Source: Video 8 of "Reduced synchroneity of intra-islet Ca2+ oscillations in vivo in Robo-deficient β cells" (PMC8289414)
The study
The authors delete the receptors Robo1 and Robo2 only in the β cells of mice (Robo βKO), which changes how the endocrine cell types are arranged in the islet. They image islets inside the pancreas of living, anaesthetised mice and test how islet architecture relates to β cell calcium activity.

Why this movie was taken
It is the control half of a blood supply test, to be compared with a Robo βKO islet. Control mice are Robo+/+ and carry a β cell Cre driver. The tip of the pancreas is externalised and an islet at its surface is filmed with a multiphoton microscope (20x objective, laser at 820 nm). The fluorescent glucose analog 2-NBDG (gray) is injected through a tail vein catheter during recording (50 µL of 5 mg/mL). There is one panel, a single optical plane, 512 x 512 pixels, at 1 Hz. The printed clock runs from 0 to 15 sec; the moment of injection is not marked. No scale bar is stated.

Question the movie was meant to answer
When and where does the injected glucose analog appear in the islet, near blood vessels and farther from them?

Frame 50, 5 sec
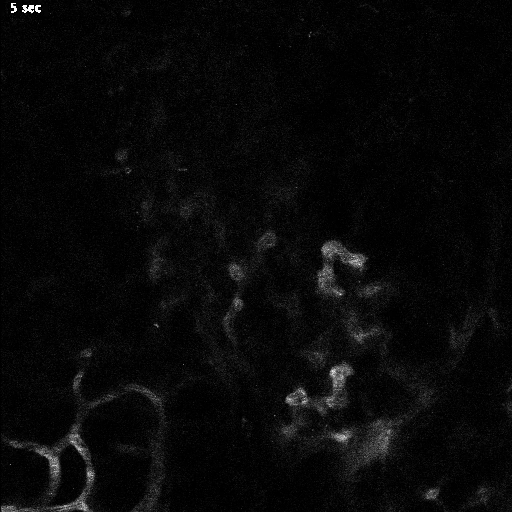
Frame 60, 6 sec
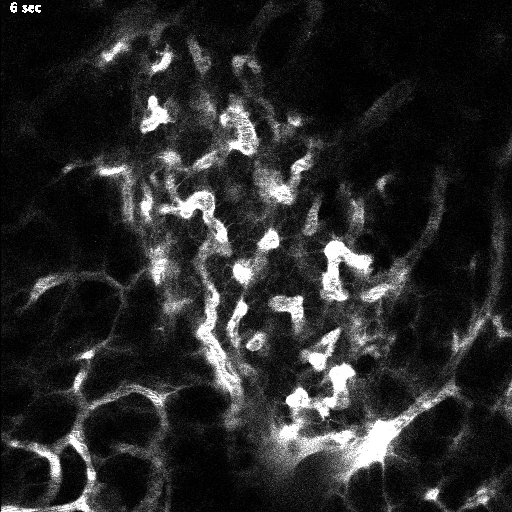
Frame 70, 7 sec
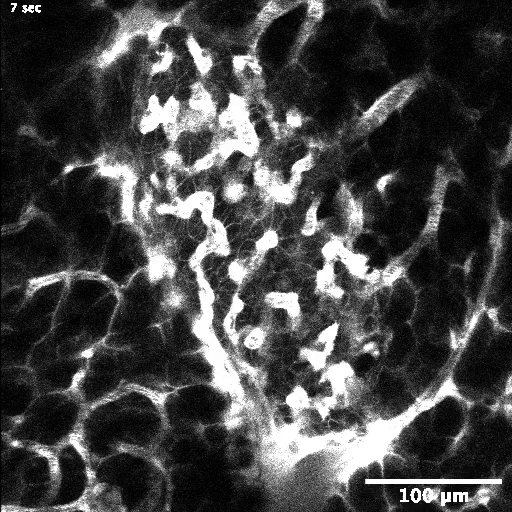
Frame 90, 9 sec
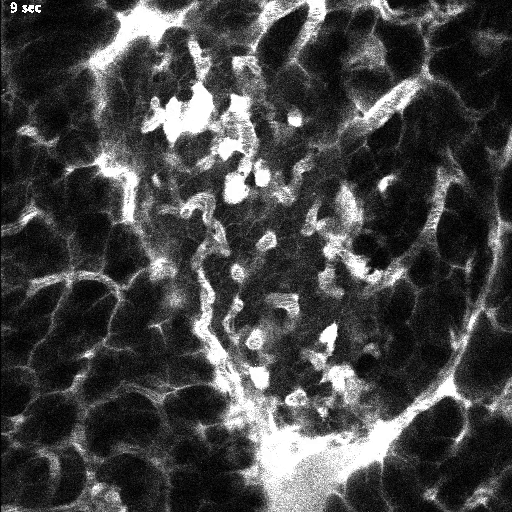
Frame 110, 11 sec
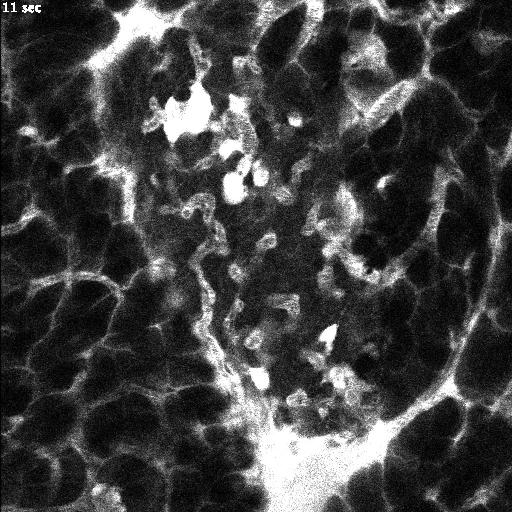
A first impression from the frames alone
An apparently continuous capillary leaves the islet into exocrine tissue, with the islet part filling first. Seen: the islet segment is bright at 5 sec, while the path beyond the border is faint or dark. By 6 sec the outer path is partly filled, by 7 sec brighter, and from 8 sec on the path looks continuous from islet to exocrine vessel. From other work, both islet-to-acinar drainage and shared capillary beds have been proposed. Inference: this may be one directly visible path carrying islet blood to acini. It is a more specific test than the overall exocrine lag, but continuity in one plane is not proof of connection and flow direction was not measured.

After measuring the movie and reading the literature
Dye passes from islet outward along one vessel
In one islet of one living mouse, an injected fluorescent sugar lit an islet capillary about a second before it lit an apparently connected vessel in the enzyme-making tissue, which fits blood leaving the islet there but does not prove it; this route was already described in the literature.

Two tests this claim needs cannot be run here: a z-stack to show that the vessels join, and red cell direction to show which way blood moves. Everything below is one path, in one islet, in one mouse.

An islet has to hand its blood on somewhere. The first reader noticed a capillary that seems to leave the islet and lights up from the islet side. That is there, but it is a known kind of route.

The movie holds only 16 distinct images. In them, two short islet capillaries meet at the border beside dark bodies and continue as one vessel curving up through exocrine tissue. At 5 sec the islet capillaries carry dye while the junction, in the same rows, is almost at background. By 6 sec the junction is about half filled and the outer vessel dim; by 7 to 8 sec the whole path is bright. Half filling comes at about 5.5 s in the islet, 6.2 s at the junction and 6.6 to 7.0 s beyond. Scan direction does not explain this. A vessel left of the islet gives the opposite order, toward the islet, in every timing mode, so the method does not simply favour outward answers.

Several results weaken it. With fixed brightness thresholds the order along the outer path is weak (0.46-0.54), and along its in-focus part the delay is only 0.06 to 0.33 s. So I keep islet first, junction second, outer vessel last, and drop any steady front or speed. The plane shifted between seconds and the neck from the brighter capillary is weak at 6 sec. Exocrine vessels are late in general, and one not seen joining the islet fills in a similar order. I put outward flow through a real connection at about 60%; separately filled crossing vessels are the main rival. Whether the vessel feeds acini is untested.

In the Robo bKO movie, 3 of 4 hand-picked border paths fill outward and 1 does not, and none is as clear.

The paper measured dye in the islet only; its Fig. 6E shows this vessel unlabelled. The nearest paper I opened, a review, gives the insulo-acinar portal idea and continuous capillaries entering and exiting islets; another reports that red cells in 391 mouse islets showed flow both ways. That original could not be opened. What is left as new is only the first-pass glucose analog view.

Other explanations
1. Two crossing vessels, the outer one filled separately (about 28%). For: exocrine vessels are late in general (row-matched F6 0.28-0.57 against islet 0.74-1.22), the right vessel fills in a similar order without a visible islet link, and the neck is weak at 6 sec. Against: wall and brightness run through the junction from 7-8 sec.
2. Plane shift or raster timing makes the gradient (about 8% for the islet-to-outer order as a whole; more likely for the fine order along the outer vessel). For: a check motion, a check threshold dependence. Against: same-row contrast at 5 sec; order kept under either scan direction or none.
3. The exocrine vessel feeds the islet (about 3%). Against: its far end is last or equal, never first. Filling toward the islet does occur on the left side.
4. Leaked dye, not a vessel (about 1%). Against: sharp walls and banded lumen texture, rise within about 2 s.

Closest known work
Nearest paper opened: PMC8142941, review of in vivo islet microcirculation. States the insulo-acinar portal idea (efferent islet blood drains to exocrine tissue), shows capillaries entering and exiting the islet, continuous with exocrine ones in 3D, and describes tracking single labelled red cells. Same: islet-to-exocrine continuity and exit. Differs: 3D structure and red cells, not first-pass small dye along one vessel.
PMC10378168 (opened): says two-way flow between islet and exocrine tissue was demonstrated in mouse by red cell recordings in 391 islets of 192 mice. Covers outward flow with better evidence.
PMC7306124 (Dybala 2020, that original): not in the open collection. PMC2564611 (Nyman 2008): not available.
PMC11825823 (opened): review describing islet blood resupplying acini, citing Murakami corrosion casts.
PMC6559992 (opened): intravital platform; passages returned do not concern drainage. PMC13066563 (opened): cites Dybala 2020; passages returned have no flow data.
PMC13313501 (abstract only): interface capillary counts at the islet edge.
Left as new: only the use of a first-pass glucose analog to time one such path.

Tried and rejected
Red cell streak tilt as a direction readout: texture was dominated by vessel edges and motion and no vessel of known direction was available to calibrate it; uninformative, not negative. A front speed (113-142 um/s): withdrawn, because a check shows it rests mostly on the junction-to-outer step and the dim middle stretch. Raw 5 sec darkness as proof of lag: rejected alone, because vessels in rows above about 220 are nearly all dark at 5 sec, islet included. Fixed pixels across 5 to 8 sec: replaced by local maxima because of motion. Slope within segment A: not trusted, neck weak at 6 sec. Worry that the left vessel's reverse order came from plateau normalisation: tested with peak and fixed thresholds, it held.

